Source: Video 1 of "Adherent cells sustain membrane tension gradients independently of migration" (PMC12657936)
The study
The authors use Flipper-TR, a fluorescent membrane probe whose lifetime depends on lipid packing and can report tension, to map membrane tension in artificial membranes and in cells by confocal fluorescence lifetime imaging (FLIM).

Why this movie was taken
It is part of testing the probe in vitro, without cells. Lipids dried on silica beads are hydrated on plasma-cleaned glass in buffer with 1 µM Flipper-TR; a single bilayer wets the glass and spreads outwards from the bead. Friction with the glass is known to set up a tension gradient. A title card announces five compositions; the paper lists DOPC:DOPS 60:40, DOPC:DOPS:Chol 42:28:30, and DOPC:bSM:Chol 1:1:1, 1:1:2 and 2:2:1 (bSM, brain sphingomyelin; Chol, cholesterol). They probably follow one another, each labelled above the image. Colour is average ("fast") lifetime, 1.0 ns (dark blue) to 4.5 ns (dark red) in the last frame; brightness follows photon count, black is no signal. Axes in µm (field about 128 µm); clock in minutes:seconds, possibly restarting for each composition.

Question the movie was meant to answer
How is Flipper-TR lifetime distributed across a spreading bilayer, does it change over time, and does it depend on lipid composition?

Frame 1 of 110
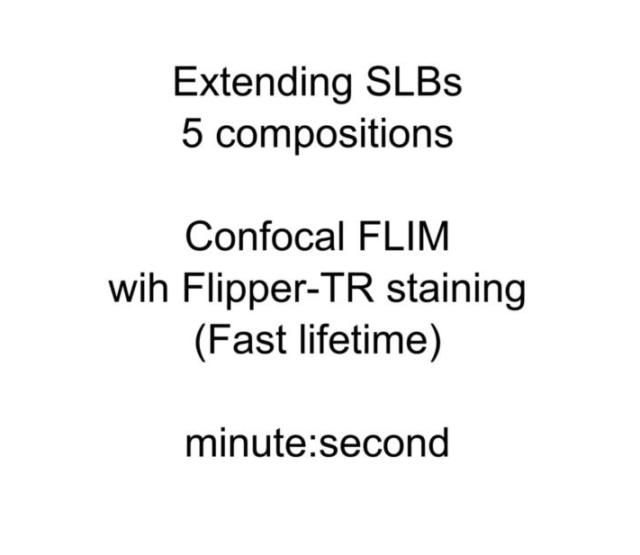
The system is a cell-free membrane: a dried multilayer lipid store on a silica bead, a clean hydrophilic glass surface, buffer, and Flipper-TR. Once hydrated, the store feeds a single bilayer that wets the glass. Adhesion pulls its front outwards while friction with the glass resists the lipid flowing out from the bead. Tension should therefore be highest at the advancing edge and fall towards the bead, and as the patch lengthens and slows, that gradient should become shallower.

Flipper-TR inserts among the lipid tails, and its two twisted halves are pressed flatter where packing is tighter, which lengthens its lifetime. Composition matters because cholesterol orders lipid tails, especially alongside saturated sphingomyelin, so those mixtures should start with longer lifetimes than DOPC:DOPS. Tension has a less obvious effect: simple stretching spreads lipids apart and could shorten lifetime, whereas in other work on mixtures able to separate into domains, and in cells, higher tension lengthens it. The five mixtures test which response appears, with no cytoskeleton or proteins to confuse it.

No membrane is visible yet. The opening card announces only extending supported bilayers, five compositions and the fast-lifetime readout, so the state of spreading and any lifetime gradient remain unknown.

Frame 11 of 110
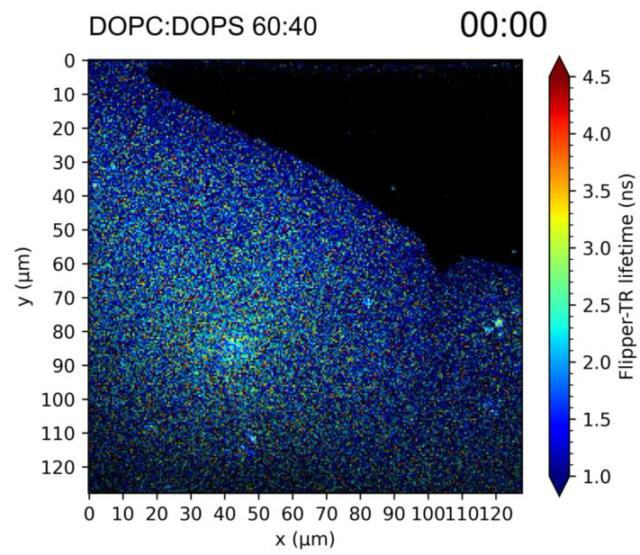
The first mixture, DOPC:DOPS without cholesterol, has already wetted much of the glass when its clock starts, so spreading began before 00:00. The membrane ends in a sharp, gently curved front against bare glass. The notch probably marks where two spreading lobes are meeting, perhaps fed by different beads, although a spot that pins the edge could do the same.

Flipper-TR lifetimes are mostly short, roughly 1.3 to 2.5 ns, as expected when unsaturated tails pack loosely and give the probe little reason to flatten. Lifetime seems shortest in a band behind the front and longer deeper in the patch, around its brightest region. If tension peaks at the edge, this fits stretched lipids spacing apart and letting the probe relax. The evidence is tentative: pixels are noisy, and the bright region could include out-of-focus lipid from the store or extra layers. One time point cannot show advance.

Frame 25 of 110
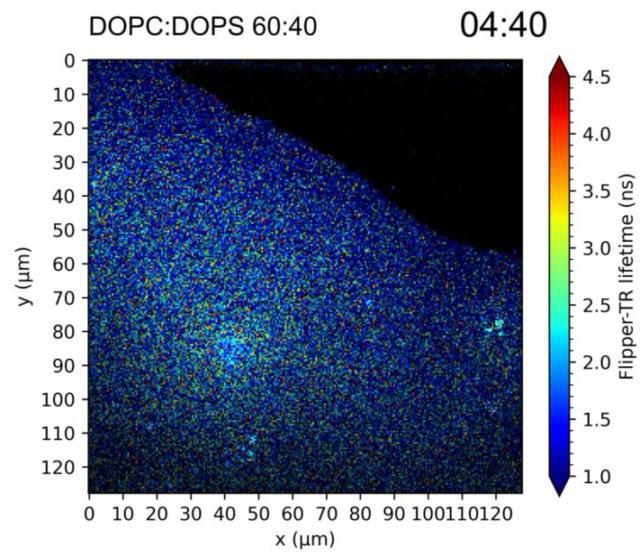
The DOPC:DOPS bilayer is still spreading, but slowly. Over 4 min 40 s most of its front gains only about 3 to 5 µm, roughly 1 µm per minute, as expected if adhesion must pull lipid across a long, frictional patch.

The notch fills faster than its surroundings, mostly by 01:40, and leaves a smooth junction with no visible seam. Two lobes fusing would do this, since joining shortens the costly exposed edge of the bilayer; release from a pinning spot is less likely but not excluded. A shallow new indentation farther along the front probably marks glass that locally holds the edge back. Small bright deposits stay in place, so they are probably stuck to the glass and cannot trace lipid flow.

The short-lifetime band keeps pace with the edge, supporting a link to the front's stretched, loosely packed lipids rather than to one place in the field. Averaged over many pixels, Flipper-TR lifetime drifts down by a little under 0.1 ns in the whole sheet, edge and interior alike, so the gradient itself hardly changes. A drop shared by edge and interior is not what a relaxing tension gradient would give; slow loosening of the membrane, light damage to lipid or probe, or probe exchange are possible causes.

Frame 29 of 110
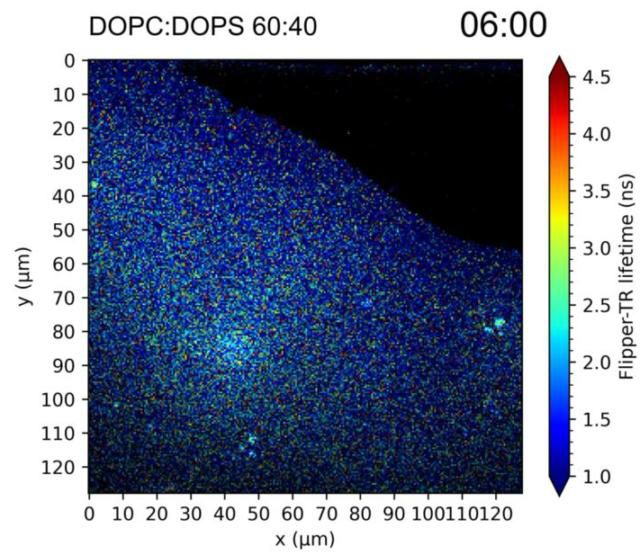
The DOPC:DOPS bilayer keeps creeping outwards at almost its earlier pace: in these 80 seconds most of its front gains a little over 1 µm, about 0.9 to 1 µm per minute. Adhesion therefore still outpaces the friction of dragging lipid across an already long patch, and any slowing is too small to be sure of.

The front snags at one small point on its upper stretch, where a tiny nick sharpens by 05:40 and remains at 06:00 while the membrane beside it moves on. This fits the edge being held by a local defect or deposit on the glass, and supports the earlier pinning interpretation for small indentations.

Flipper-TR lifetime keeps the same pattern, shorter behind the front and longer in the interior. The slow downward drift of the whole sheet is too small to resolve over so short an interval, and the gradient does not visibly change, as expected of a sheet still spreading at a nearly constant speed.

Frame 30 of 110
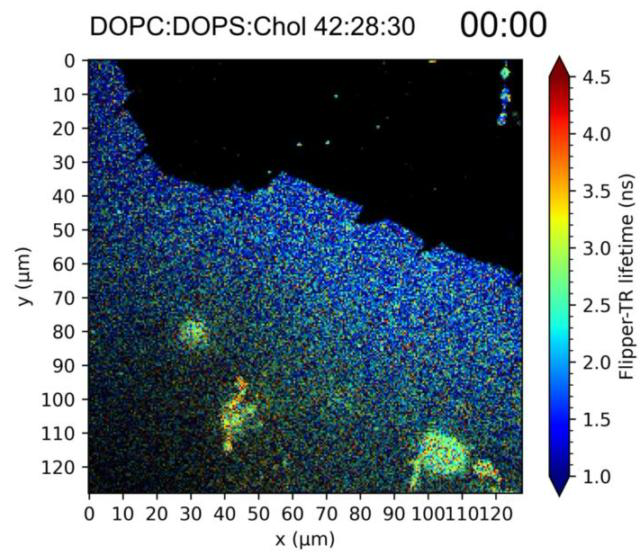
The experiment has moved to a new bilayer, so this is a change of sample rather than a response of the first. DOPC and DOPS keep their 60:40 ratio while cholesterol makes up 30% of the lipid, isolating its effect. Cholesterol's rigid rings order neighbouring tails, and Flipper-TR responds as expected: lifetimes shift modestly upwards, to roughly 1.5 to 2 ns near the front and 2 to 2.5 ns or more deeper in. Unsaturated tails pack poorly against cholesterol, which probably keeps the shift small.

The edge-to-interior pattern recurs, with shorter lifetimes near the front, again consistent with tension loosening the packing. Dim signal and out-of-focus lipid could exaggerate the interior values. Bright patches at about 2.5 to 3.5 ns are probably multilayered lipid reserves, under less tension than the spreading sheet.

This front is stepped and notched, suggesting stronger local pinning or merging lobes; small deposits on the glass ahead could become further snags. Its speed is not yet known.

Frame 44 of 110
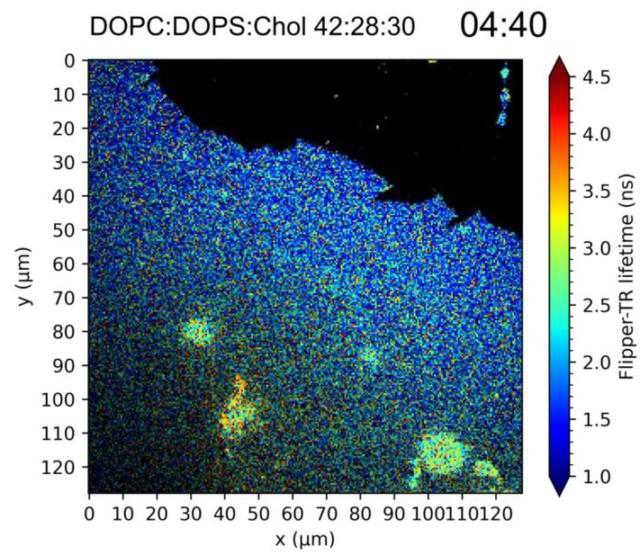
The cholesterol-containing DOPC:DOPS bilayer is actively spreading: much of its front gains about 8 to 14 µm in 4 min 40 s, a little over 2 µm per minute and faster than the first sample. Patch age and lipid supply could explain this as easily as cholesterol.

Lipid is probably streaming outwards throughout the sheet, because a small bright body visible in the interior by 00:40 drifts towards the front at about 3.5 µm per minute, faster than the front itself. Lipid fanning out from a compact source should move fastest close to that source, so this fits; the body may be a vesicle or lipid clump carried by the bilayer. The large reserves stay nearly fixed. One loses most of its thin tail by 01:20, leaving a faint remnant, while its neck and main body persist; whether it feeds the sheet is not shown.

The two deepest steps travel with the front, so fixed pinning no longer explains them; they are more likely seams or defects carried in the edge. A smaller notch does linger at a glass deposit, then fills by 04:00, fitting temporary snagging.

Short lifetimes still follow the front, supporting a gradient tied to the moving edge. Where the sheet is clear of the reserves, the gradient's strength does not measurably change.

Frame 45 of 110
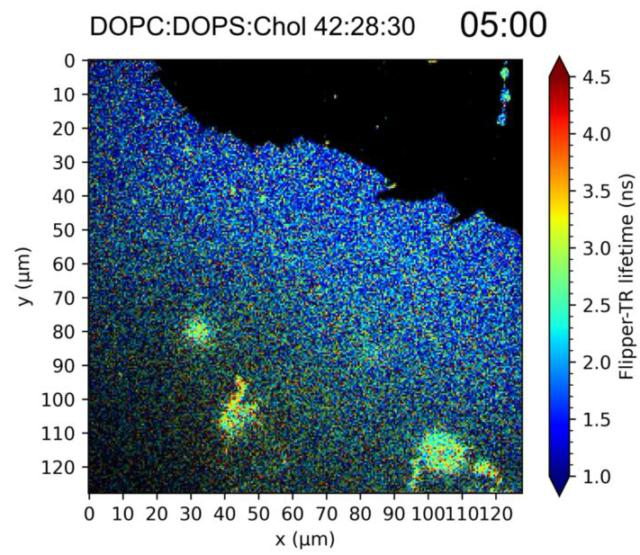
The cholesterol-containing DOPC:DOPS sheet keeps wetting the glass: 20 seconds adds about 0.5 to 1.2 µm along most of the front, in line with its earlier pace. The deep steps persist in the moving edge, and a small lipid-bright tip beside one of them advances with it, which again fits defects carried in the membrane better than fixed pins.

The lipid reserves hold their positions. The elongated one keeps its neck, with only small changes of outline that are hard to separate from noise, so there is no sign that it is being drained. The small rounded body deeper in the patch looks fainter but remains on its outward path; its signal dipped in the same way about 100 seconds earlier and returned, so this is probably another flicker, perhaps from bobbing through the focal plane, rather than loss.

Flipper-TR lifetime remains shorter behind the front and longer inside, so no change in packing is resolved.

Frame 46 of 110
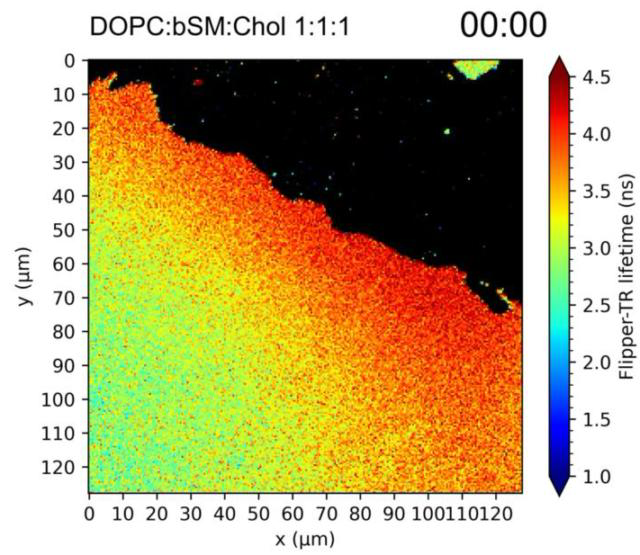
This is a new bilayer, with brain sphingomyelin replacing DOPS at one third of the lipid. Sphingomyelin's mostly saturated tails pack closely with cholesterol, so Flipper-TR is held flatter: lifetimes span roughly 2.9 to 4.1 ns, even the shortest above nearly all of the earlier sheets.

The gradient has also reversed. Lifetime is longest behind the front, about 3.9 to 4.1 ns, and falls smoothly to about 2.9 to 3 ns deep in the patch. If tension peaks at the edge, tension here accompanies tighter packing around the probe, contrary to simple stretching. Tension probably promotes ordered, sphingomyelin- and cholesterol-rich nanodomains; in other work, raised tension brings out domains in sphingomyelin-cholesterol vesicles (PMC4197780). No domains are resolved, so they would have to be very small. Lipids sorting along the flow could give the same pattern without a direct tension response.

The long-lifetime zone is broader along one flank, so distance from the edge alone does not set packing; distance from the lipid source may matter too. Spreading cannot yet be judged.

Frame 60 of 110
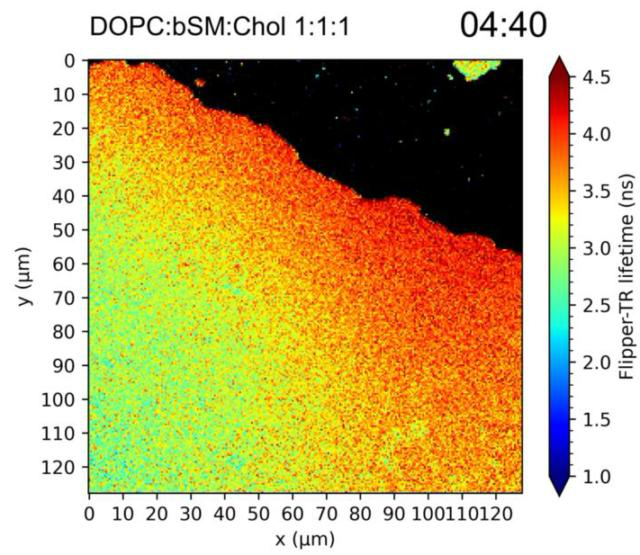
The sphingomyelin-cholesterol bilayer is spreading actively and carrying its packing gradient with it. Most of the front advances about 9 to 13 µm in 4 min 40 s, slowing slightly from about 2.5 to 2.1 µm per minute, so ordered lipids do not prevent flow. Newly wetted areas have Flipper-TR lifetimes near 4 ns, while membrane over the same glass farther back falls by 0.1 to 0.2 ns as the front moves away. That fits lipids repacking as local tension relaxes, although lipid sorted by the flow could also travel with the edge.

The gradient itself becomes shallower. Lifetime just behind the front stays near 3.9 to 4 ns, but its fall towards the interior eases from about 0.20 to 0.16 ns per 10 µm. A front tension fixed by adhesion and spread over a lengthening patch would do this, and so could sorted lipids spreading out.

The deep notch closes by 01:20, and the edge is smoother by the end, probably because its exposed rim is costly. A small lipid island ahead barely spreads and stays near 3 ns, which suggests long lifetime is tied to spreading rather than composition alone; but it could be multilayered, making it an imperfect control.

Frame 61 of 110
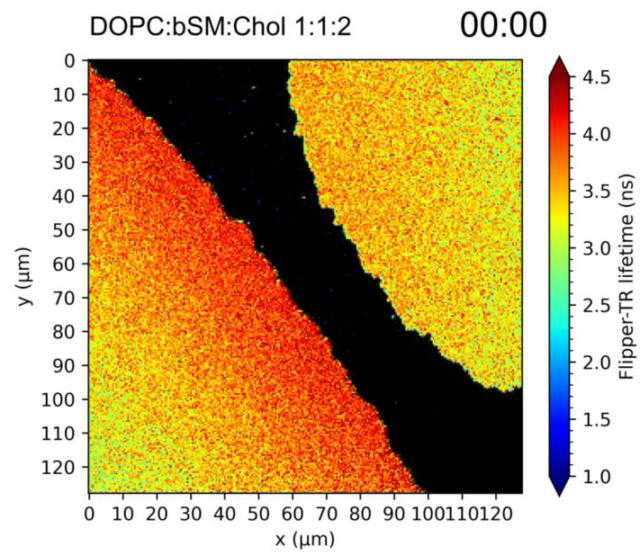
This is a new sample holding two facing bilayers, with cholesterol raised to half the lipid. Flipper-TR still reads longest behind each front: about 4 ns falling to near 3.2 ns deep in the lower sheet, but only about 3.5 falling to 3.2 ns in the upper one. The extra cholesterol does not raise the peak above the 1:1:1 mixture, so the probe may already be nearly flattened there.

The two sheets share nominal composition, probe and imaging, making a better comparison than the earlier small island. Their difference implies that something besides composition sets packing, probably tension: the upper sheet may be spreading more slowly or be nearer rest, though unequal lipid mixing between beads is possible. In other work, this much cholesterol tends to suppress visible domain separation, so the gradient probably does not need large domains; smaller ones or lipid sorting remain possible. Neither front's motion is known yet.

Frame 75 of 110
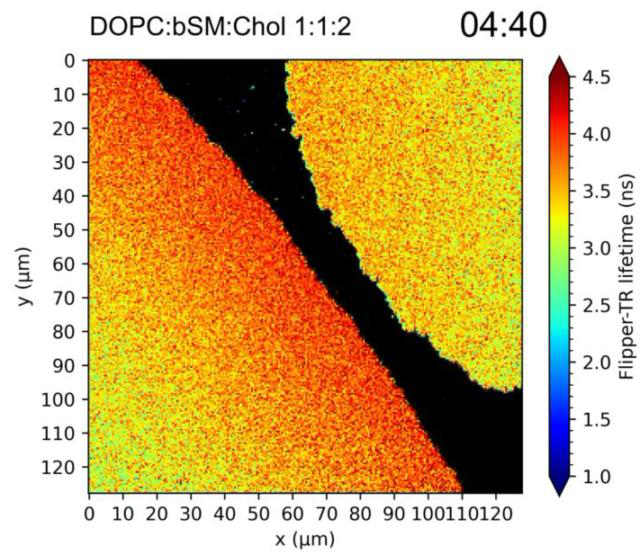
The two facing bilayers now separate clearly by behaviour. The lower sheet is spreading, its front gaining about 9 to 10 µm in 4 min 40 s, roughly 2 µm per minute, while the upper one has essentially stalled, creeping no more than about 1 µm. This supports the idea that the upper sheet is near rest, with adhesion balanced by friction, edge pinning or an exhausted lipid supply.

Flipper-TR lifetime follows motion: about 4 ns behind the advancing front, but only about 3.5 ns behind the stalled one, where it falls inwards about four times more gently. Less flow means less frictional tension, so this fits tension promoting tight packing. Flow-driven lipid sorting would also fade at rest and remains possible.

The moving edge smooths, its step filling by about 03:00, whereas the stalled edge keeps its serrations, probably held by the glass. As the lower front moves on, membrane left farther behind shortens in lifetime, so packing relaxes there. The lower sheet's gradient also eases slightly, from about 0.13 to 0.11 ns per 10 µm, as its patch lengthens, while the stalled sheet's lifetimes do not change at all. That contrast ties the change to spreading rather than to a drift of the probe or instrument.

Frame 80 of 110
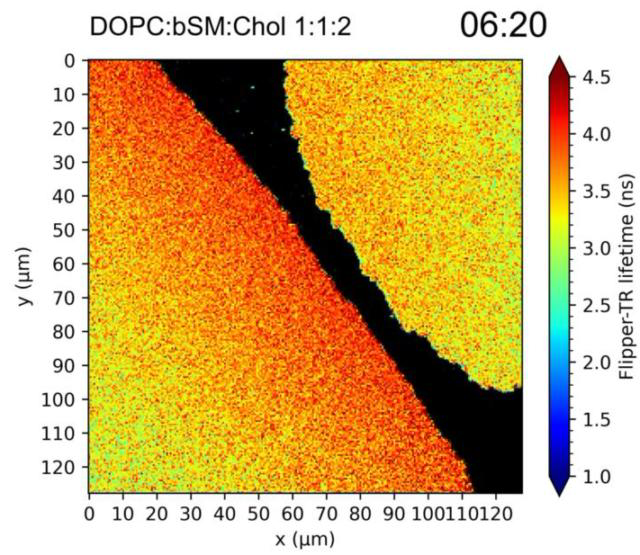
The lower DOPC:bSM:Chol 1:1:2 sheet keeps wetting the glass at an only slightly reduced pace: its front gains about 3 µm in 100 seconds, roughly 1.8 µm per minute. Lipid supply and adhesion therefore still outpace friction, whose share should grow as the patch lengthens. The upper sheet remains all but stalled, with the same serrations in its edge; over the whole sequence it has crept about 1 µm. The bare gap between them narrows to about 5 µm at its tightest without contact, and neither front visibly responds to the other, as expected if each sheet is driven by its own contact with the glass.

Flipper-TR stays near 3.9 ns behind the moving front, so the tightly packed zone travels with it. The stalled sheet keeps its weak gradient, from about 3.5 ns near its edge to 3.2 ns deeper in, and its outermost rim, 1 to 2 µm wide, reads shorter still, which the moving front's rim does not; the cause is unclear. Liquid-like friction cannot sustain a tension gradient without flow, so the weak gradient probably reflects very slow creep or sorted lipids, which would take many minutes to remix by diffusion across tens of micrometres.

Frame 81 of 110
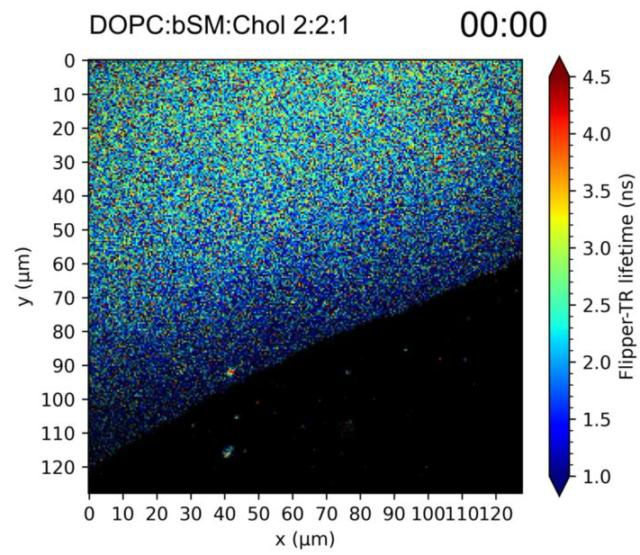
This new bilayer has more sphingomyelin than the last two mixtures (40% of the lipid) but only 20% cholesterol, and its packing pattern has flipped back. Flipper-TR reads about 1.5 to 1.9 ns behind the front, rising to roughly 2.3 to 2.5 ns deeper in, so the probe sits in loosely packed membrane, much as in DOPC:DOPS with cholesterol. Sphingomyelin alone therefore does not ensure a long-lifetime edge, which narrows my earlier explanation.

In other work, supported bilayers of very similar composition separate into DOPC-rich disordered and sphingomyelin- and cholesterol-rich ordered liquids (PMC2705791). Fluid, DOPC-rich lipid probably runs ahead while stiffer sphingomyelin-rich lipid lags or stays in the store. The leading sheet would then have too little ordered lipid for tension to build tightly packed domains, leaving simple stretching to dominate. No domains are resolved, so this is a guess. The signal near the edge is dim as well as short-lived, and dimness alone darkens this display, so it should not be read as still shorter lifetime.

The smooth front suggests little pinning, but its motion is not yet known.

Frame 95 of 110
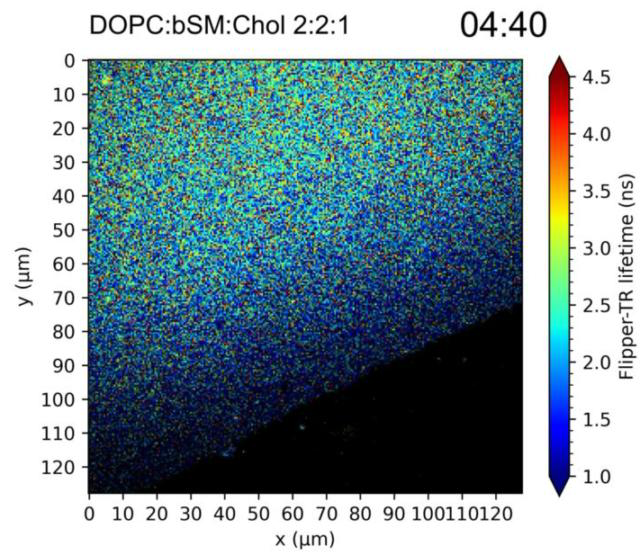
The DOPC:bSM:Chol 2:2:1 sheet is spreading steadily and is the fastest so far: its front gains about 12 to 15 µm in 4 min 40 s, close to 3 µm per minute, with at most a slight slowing. A fluid, loosely packed leading sheet would meet less friction, but patch age or a generous lipid store could explain this too.

Flipper-TR's short-lifetime zone travels with the edge, while membrane over fixed glass behind it rises by about 0.2 ns. This is the mirror image of the 1:1:1 mixture. It fits stretched lipids repacking as local tension falls, or sphingomyelin-richer lipid arriving behind a DOPC-rich front. The gradient eases a little, from about 0.12 to 0.10 ns per 10 µm, as expected if a similar drop in tension is spread over a longer patch.

The front passes several glass deposits with only small ripples, supporting weak pinning. One deposit fades soon after being covered and another as the front reaches it, so they may be vesicles merging with the sheet or being pushed off the glass.

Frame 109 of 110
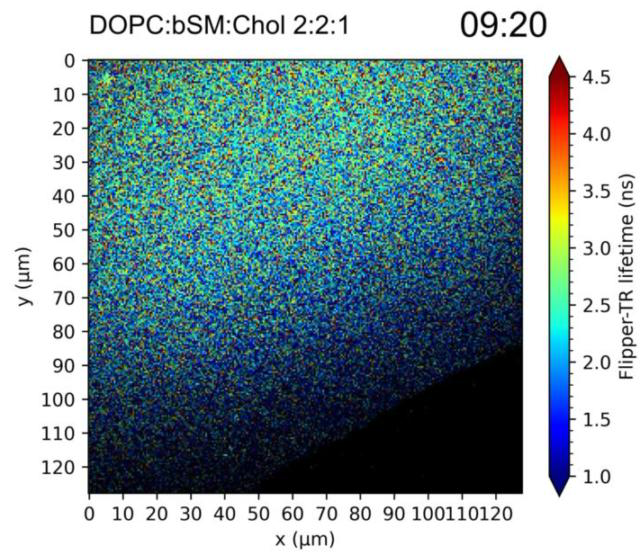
The DOPC:bSM:Chol 2:2:1 sheet is still spreading but has begun to slow: its front gains about 11 to 13 µm in 4 min 40 s, about 2.5 µm per minute against nearly 3 before. This modest deceleration fits friction growing as the patch lengthens while adhesion stays constant, though a dwindling lipid store could also slow it. The edge stays nearly straight as it crosses deposits. The large deposit it had just reached is overrun and leaves only a faint remnant on the same spot, so most of it has probably merged with the sheet or come off, and what remains is stuck to the glass rather than flowing with the lipid.

Flipper-TR's short-lifetime zone moves on with the edge, and membrane over fixed glass again lengthens, by about 0.1 ns. The gradient goes on easing, to about 0.09 ns per 10 µm. A tension gradient relaxing as flow slows would do this, but sorted lipids slowly remixing would too. The front is also dimmer than before, partly because it is moving into a darker part of the field.

Across the movie, spreading edges read shorter than their interiors in three mixtures but longer in 1:1:1 and 1:1:2. If tension peaks at every moving front, Flipper-TR's response to it depends on composition.

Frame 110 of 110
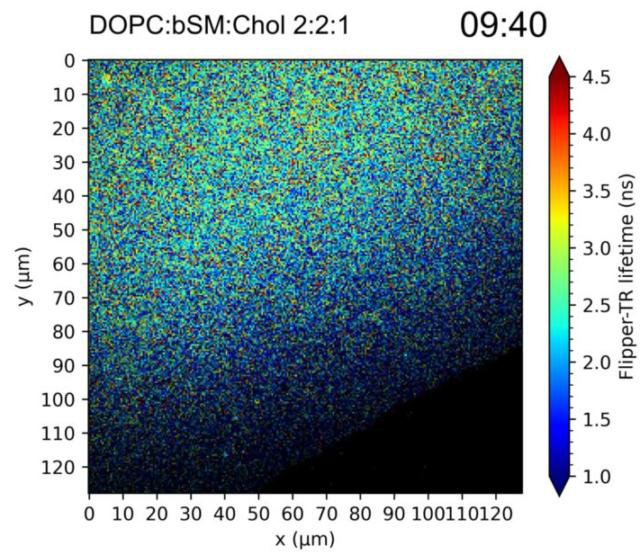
The DOPC:bSM:Chol 2:2:1 sheet shows no resolvable change in these last 20 seconds. Most of its front gains less than about 1 µm, which is about what its recent pace of 2 to 2.5 µm per minute would give, so this does not show that it has stalled. Flipper-TR still reads about 1.5 to 1.9 ns behind the edge and 2.3 to 2.5 ns deeper in, with only pixel flicker between frames, so loosely packed lipid still leads the sheet when the recording ends.

The movie therefore ends before this bilayer reaches rest, leaving two explanations open. A gradient set by tension should fade soon after flow stops, whereas lipids sorted along the sheet would take much longer to remix. Tension was also inferred from spreading rather than measured independently, so the composition-dependent sign of the probe's response remains the likeliest reading rather than a proven one.

